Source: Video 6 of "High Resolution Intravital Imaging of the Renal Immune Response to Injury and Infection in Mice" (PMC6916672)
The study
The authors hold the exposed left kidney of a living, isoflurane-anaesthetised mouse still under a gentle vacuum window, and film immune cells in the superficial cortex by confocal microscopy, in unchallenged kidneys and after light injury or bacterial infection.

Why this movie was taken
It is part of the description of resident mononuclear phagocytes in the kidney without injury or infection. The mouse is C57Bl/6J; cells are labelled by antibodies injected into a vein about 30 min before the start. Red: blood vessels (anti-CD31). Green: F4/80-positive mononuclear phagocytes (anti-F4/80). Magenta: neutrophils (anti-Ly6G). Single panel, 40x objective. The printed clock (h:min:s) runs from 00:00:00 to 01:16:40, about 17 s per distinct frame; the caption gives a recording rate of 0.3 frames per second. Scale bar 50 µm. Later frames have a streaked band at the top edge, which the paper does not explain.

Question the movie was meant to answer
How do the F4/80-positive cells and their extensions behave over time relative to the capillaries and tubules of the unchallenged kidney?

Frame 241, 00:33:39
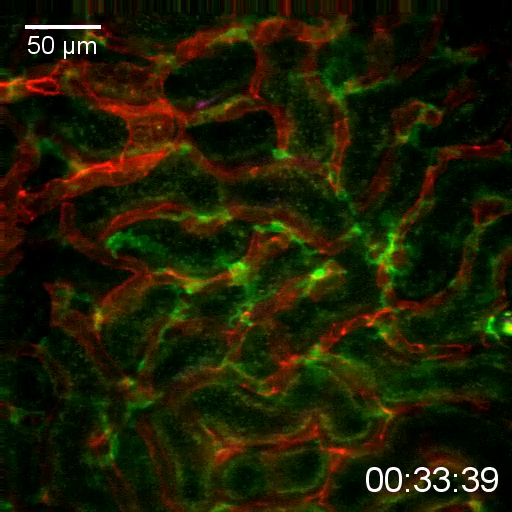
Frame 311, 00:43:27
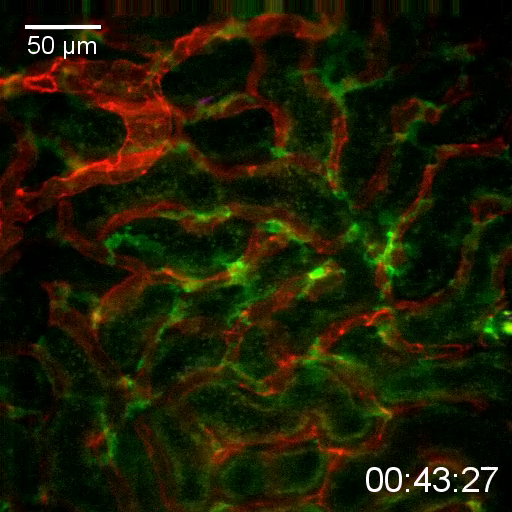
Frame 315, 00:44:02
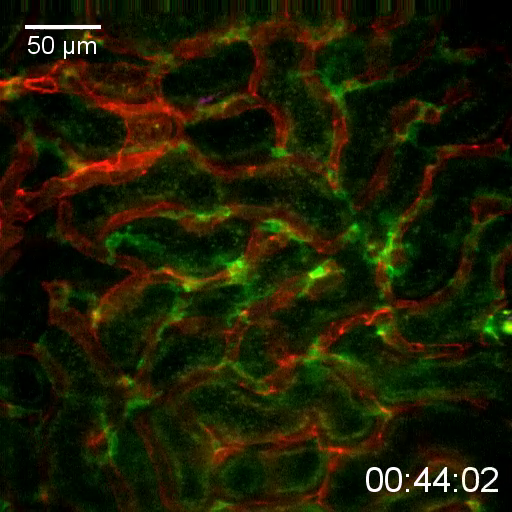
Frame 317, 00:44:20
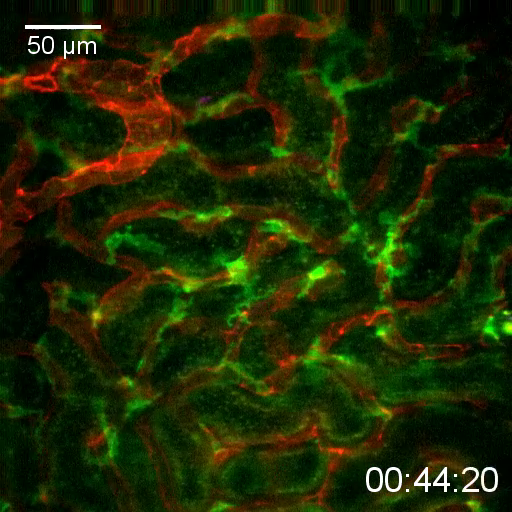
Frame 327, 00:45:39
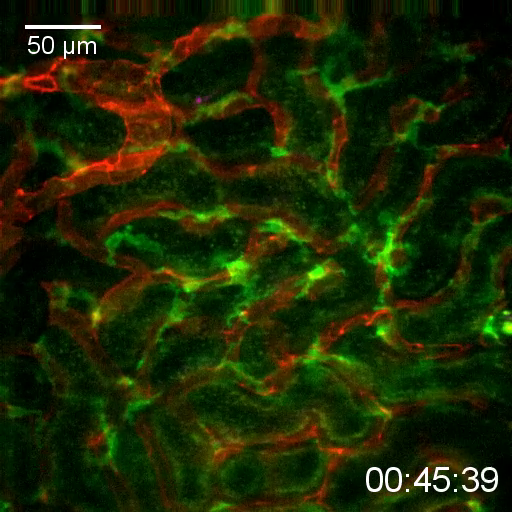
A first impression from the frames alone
The arched cell's extension cycle falls inside a long depth excursion. Seen: the wide vessel loses its mosaic and curved lower wall around 00:33 and regains them only near the end. The arched cell's long tip appears, holds and withdraws between about 00:36:30 and 01:07, inside that window, and the cell looks blunt again when the first depth returns. This overlap weakens the main evidence for moving extensions. Against a pure depth cause, the tip grows several minutes after the shift, withdraws while the mosaic is still mostly absent, and does not return during the 00:59:33 displacement. Inference: real movement is still favoured, but its size is uncertain.

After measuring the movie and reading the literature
Kidney macrophage arm moved despite focus drift
In one immune cell of a living mouse kidney, a thin arm grew about 7 micrometres over a capillary and shortened again; the imaging plane was drifting at the time, but the drift as measured does not account for most of this one cycle.

The decisive test, a z-stack of this cell, does not exist; what follows rests on one cycle of one process in one movie, with depth inferred from texture.

Resident phagocytes of the kidney are thought to survey capillaries with mobile processes. The arched cell is one of four examples circled in the source paper's Figure 5. The first reader asked whether its extension could be a change of imaging depth.

Both events are real. The cell is blunt until about 37 min, then puts out a process with a bulb that overlies a capillary. The tip advances about 6.7 um, passing half-length at 38.2 min, holds from 40 to 51 min, and passes half-length again at 54.5 min. Meanwhile the plane drifts: the wide vessel's CD31 pattern, CD31 near the masked cell and green dots in the adjacent tubule shift together from about 26 min, further until about 72 min, and partly recover.

The measured drift does not account for most of the lengthening. The tip is short at 33-36.5 min, after much of the shift, short again at 63-72 min, when displacement is greatest, and short at 75.5-77 min at a similar index to before the extension. At matched index there are 73-74 long frames, 12-28 short before and 26-49 short after. While the tip grows, local CD31 changes no more than in a typical interval (58th percentile) and the tip patch changes strongly (4th percentile); during withdrawal local CD31 is among its steadiest (95-96th percentile).

Several results go the other way. The tip patch changes most at 33-36 min, before lengthening and partly together with a depth step. A slow CD31 component resembles the tip curve (r = 0.74), and the regression test could not separate depth from movement, because time-shifted curves are predicted as well. Brief displacements mostly move the tip by 1.3 px or less, but one by 2.25 px. At the other three circled sites the green change follows local CD31, though overlapping windows make this weak; this cell should not stand for them.

Conclusion: mostly real movement in this cell, about 80% likely (inference), ordinary for the cell type and already shown in Figure 5. What remains as new is a time course and a depth caution. The passages read do not discuss depth drift in this movie, and the streaked top edge suggests undisclosed registration (inference). Cause, capillary contact and sampling are untested.

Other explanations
1. Pure depth artefact (a fixed process enters and leaves the plane): about 6%. For: overlap with the excursion, the PC4 resemblance, the 33-36 min coincidence. Against: checks. Blocked prediction of tip length from local CD31 (R2 -1.14, 0.26, 0.02 with 3, 6, 12 components) is no better than for time-shifted copies of the tip curve (up to 0.60 at k=6), so that test neither supports nor excludes depth.
2. Real movement with a substantial part of the length or early thickening due to drift or tilt: about 12%. Not excluded; 1-2 px jumps occur near 23, 33.6 and 61 min.
3. Display gain or registration artefact: under 1%. The gain step follows the extension, length is normalised, residual shifts are 0.6 px or less.
4. Another cell or deposit passing beneath: about 1%. The process looks continuous with the cell body in the frames viewed.

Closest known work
Nearest, opened: PMC6916672 (source): same cell and same extension in Figure 5. What is left as new is only a time course and a depth check of that example.
PMC10164931 (opened): serial kidney intravital imaging; axial shifts, lateral drift and 2D registration as general problems; not this cell type or test.
PMC7982483 (opened): microglia review; constant process extension and retraction, bulbous tips, isoflurane enhancing process surveillance; brain, not kidney.
PMC8960144 (not opened; abstract): cleared-kidney 3D imaging after injury; different method.
PMC8960422 (not opened; abstract): renal phagocyte subsets; not process motion.
References 13 and 26, which the source cites for this behaviour, were not found in the searches and not read.

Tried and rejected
Texture regression: blocked R2 of 0.53-0.58 fell to 0.26 and 0.02 with 3-min guard gaps and was matched or beaten by time-shifted copies; uninformative either way.
Texture nearest neighbours: matches outside the window had tips of 104-109 px, but only 32-62% were as close as within-window matches.
The first reader's argument that the tip does not return at 00:59:33: rejected, because that jump goes towards the early depth, where the cell was blunt anyway.
A second, dorsal process of the same cell as an independent control: dropped. It correlates with the tip at 0.34, and its peaks near 40 and 46 min fall at brief depth displacements.
Other Figure 5 sites: at 3 of 3 the green change follows local CD31 change (rho 0.60, 0.33, 0.48), against -0.11 at this tip. One patch overlaps the CD31 region and windows overlap in time, so this is a hint only, but it speaks against generalising from this cell.
Not run: depth index from the capillary directly under the tip (masked out to keep the tip from contaminating it); any z-stack test (no data).
One call failed for memory. Paper text and Figure 5 were read earlier than planned.

